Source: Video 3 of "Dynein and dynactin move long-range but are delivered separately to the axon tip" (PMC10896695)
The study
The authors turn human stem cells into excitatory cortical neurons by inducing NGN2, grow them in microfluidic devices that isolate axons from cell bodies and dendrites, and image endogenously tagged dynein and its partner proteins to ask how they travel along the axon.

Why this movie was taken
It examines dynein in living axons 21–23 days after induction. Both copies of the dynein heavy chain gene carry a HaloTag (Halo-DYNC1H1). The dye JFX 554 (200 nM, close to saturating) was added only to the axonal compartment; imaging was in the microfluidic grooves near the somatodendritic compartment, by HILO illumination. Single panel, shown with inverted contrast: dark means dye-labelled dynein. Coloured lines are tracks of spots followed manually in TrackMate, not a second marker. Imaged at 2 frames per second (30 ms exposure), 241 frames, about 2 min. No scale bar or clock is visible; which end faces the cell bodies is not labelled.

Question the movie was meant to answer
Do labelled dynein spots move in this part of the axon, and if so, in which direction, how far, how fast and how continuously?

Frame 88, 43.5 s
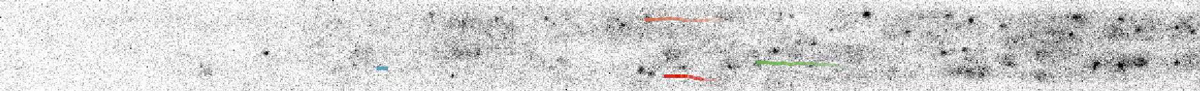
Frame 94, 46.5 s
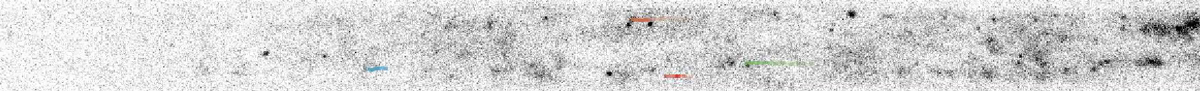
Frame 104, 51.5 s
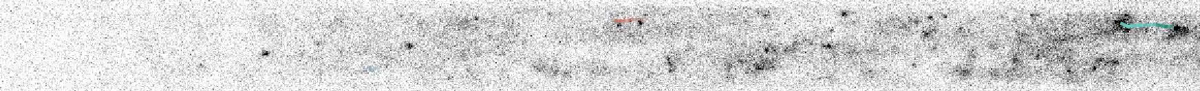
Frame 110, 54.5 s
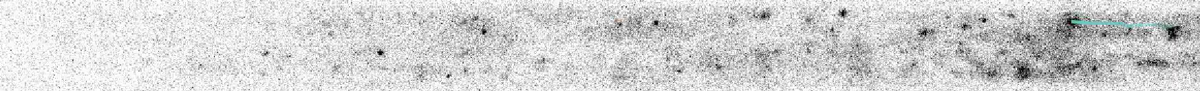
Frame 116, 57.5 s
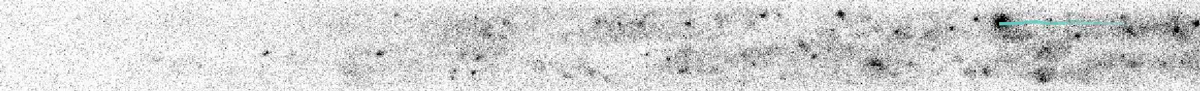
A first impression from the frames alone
Possible halt-and-rebound: a retrograde complex stops at parked dynein, and a punctum then moves off the opposite way from that place. Seen: a punctum stays near one place from about 24 to 51 s. A followed complex that had crossed much of the groove reaches it and halts by about 49 s. Two puncta are visible there at 46.5 and 51.5 s. By 54.5–57.5 s one has moved back toward the dense end at the same lateral position, then returns by 62–65 s. The notes describe the halt and the excursion separately and do not link them. Inference: meeting an obstacle may tip a cargo carrying both motors into a temporary kinesin-driven reversal that gives it another attempt. Which of the two puncta rebounded is unknown, and the track may have switched onto the parked one.

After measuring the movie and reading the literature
No rebound seen: three dynein spots, not two
In the one event examined, a moving dynein spot paused near a parked one and probably carried on in its original direction, while the spot that seemed to bounce back was most likely a third, wandering spot already nearby before the pause.

Two links cannot be shown, and come first. The wandering spot is invisible for nine frames (95-103), and the paused complex is hidden by the drawn track or too faint during its hold, where its signal did not exceed control windows. Everything below concerns one event in one movie.

The first reader saw a retrograde dynein complex stop at a parked spot and suspected that one of the two rebounded toward the axon tip. Frame by frame there are three spots. The parked spot P stays near x 620 from frame 45 to 118. The complex C arrives at 1.7 µm/s, stalls 2-2.5 µm before P, creeps past it, and stops 0.6-0.8 µm beyond it on a laterally offset line. P shifts about 8 pixels toward C during the approach and back, but it made a similar shift earlier. Whether P caused the pause is untested.

The spot that "moves back", E, appears to be a third particle. At frame 92 P, C and an E-like spot are visible together. A bright spot occupies E's zone in 0 of 80 frames before frame 81 and in 4 of 14 frames before contact, with brightness like E's afterwards. E then wanders, never detected within 2.1 µm of the halt. Its displacement grows as confined diffusion would, though one nine-step run the same way (p=0.005, noticed afterwards) allows directed bouts.

The complex probably resumes its original direction. From frame 114, with P and E still visible, a spot leaves the halt site leftward at 1.5 µm/s. Only 2 of 42,629 shifted placements match that path, and no spot was found travelling in beforehand, while the same search recovers a real mover. Calling it C remains an inference; a spot coming into focus there is the main alternative.

Elsewhere in this movie, 0 of 18 flagged passes near parked spots gave a reversal over 1 µm; the three other movies gave 1, 1 and 0 passes, too few to test.

The paper's Fig. S3 is the kymograph of this movie and shows the track ending here and E's scatter, without comment. Fig. S1C and the text describe diffusing dynein, and Fig. S2 counts pauses. In vitro, active dynein did not reverse at obstacles, and earlier apparent reversals were ascribed to diffusion. Reversal as a way past obstacles is already proposed in a review.

Conclusion: the pause and the wandering spot are real; the rebound that links them is not supported.

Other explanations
(a) Rebound of C from P: about 3%. Against: separate E-like spot before contact, departure the other way, E no closer than 2.1 µm.
(b) P rebounded: under 1%. P stays within a few px until frame 118.
(c) Material split from C or P in frames 95-103 and became E, the earlier E-like spot being another particle: about 8%. The 9-frame gap prevents exclusion; P shows no step loss at frames 103-104 and E is brighter than P or the departing spot.
(d) P caused C's pause: about 15%, untested. C slowed before P, crept past it and stopped beyond it to one side. In V3, 1 of 18 flagged passes scored as a hold against 12% of other timepoints; the flagging is crude, can include nearby mobile spots, and I did not check which event the 1 hold is. P's 8 px shift during C's approach is mildly in favour of contact.
(e) Drawn track switched from C to P: about 5%. Track end stays 6-8 px beyond P and unmasked spots appear there at frames 107 and 114.
(f) The leftward spot is a newcomer or one coming into focus at the site: about 20%. No arrival along the axon was found; arrival from out of focus cannot be tested.

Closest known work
Nearest opened paper: PMC10896695 (source, opened): diffusing dynein spots, pauses and retrograde runs. These ordinary behaviours account for the event; nothing is left as new.
- PMC6783262 (passages opened; eLife 2019): active dynein-dynactin-BICD2 gave no reversals at quantum-dot obstacles in vitro, and earlier reported reversals were ascribed to diffusion. Same possible confusion; differs in being in vitro.
- PMC6823667 (passages opened; review): stationary cargo can stall moving cargo, and reversals may help cargo pass obstacles. This is the first reader's idea, already in print.
- PMC6579510 (abstract passage read): axonal mitochondria pause more near stationary mitochondria and mostly persist in their original direction. Similar outcome; different cargo.
- PMC4695265 (Che 2016, cargos slow when crossing stationary organelles): could not be opened; known only through citations.
- PMC10662051 (not opened; search abstract): reversals of vesicles with purified dynein and kinesin-3.

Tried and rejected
- Residual signal of C in the hold window: 3.39 against control-window means from -1.4 to 6.6, so inconclusive; the hold rests on the authors' track plus weak spots at frames 106-108 and 114.
- Passes of parked puncta in V4-V6: 1, 1, 0, too few. The reversal detector does fire: 3.3% of other timepoints in V4.
- E as a directed kinesin run: one 9-step run, but linear MSD and no step correlation.
- Newcomer path into the halt site: none found, with positive control.
- E's zone also holds a bright spot in 16 of 103 frames after 138, and a control zone at x 500-560 in 16 of 241 frames, so bright spots do occur elsewhere and brightness alone does not identify E.
- Drift and duplicated frames: none found.

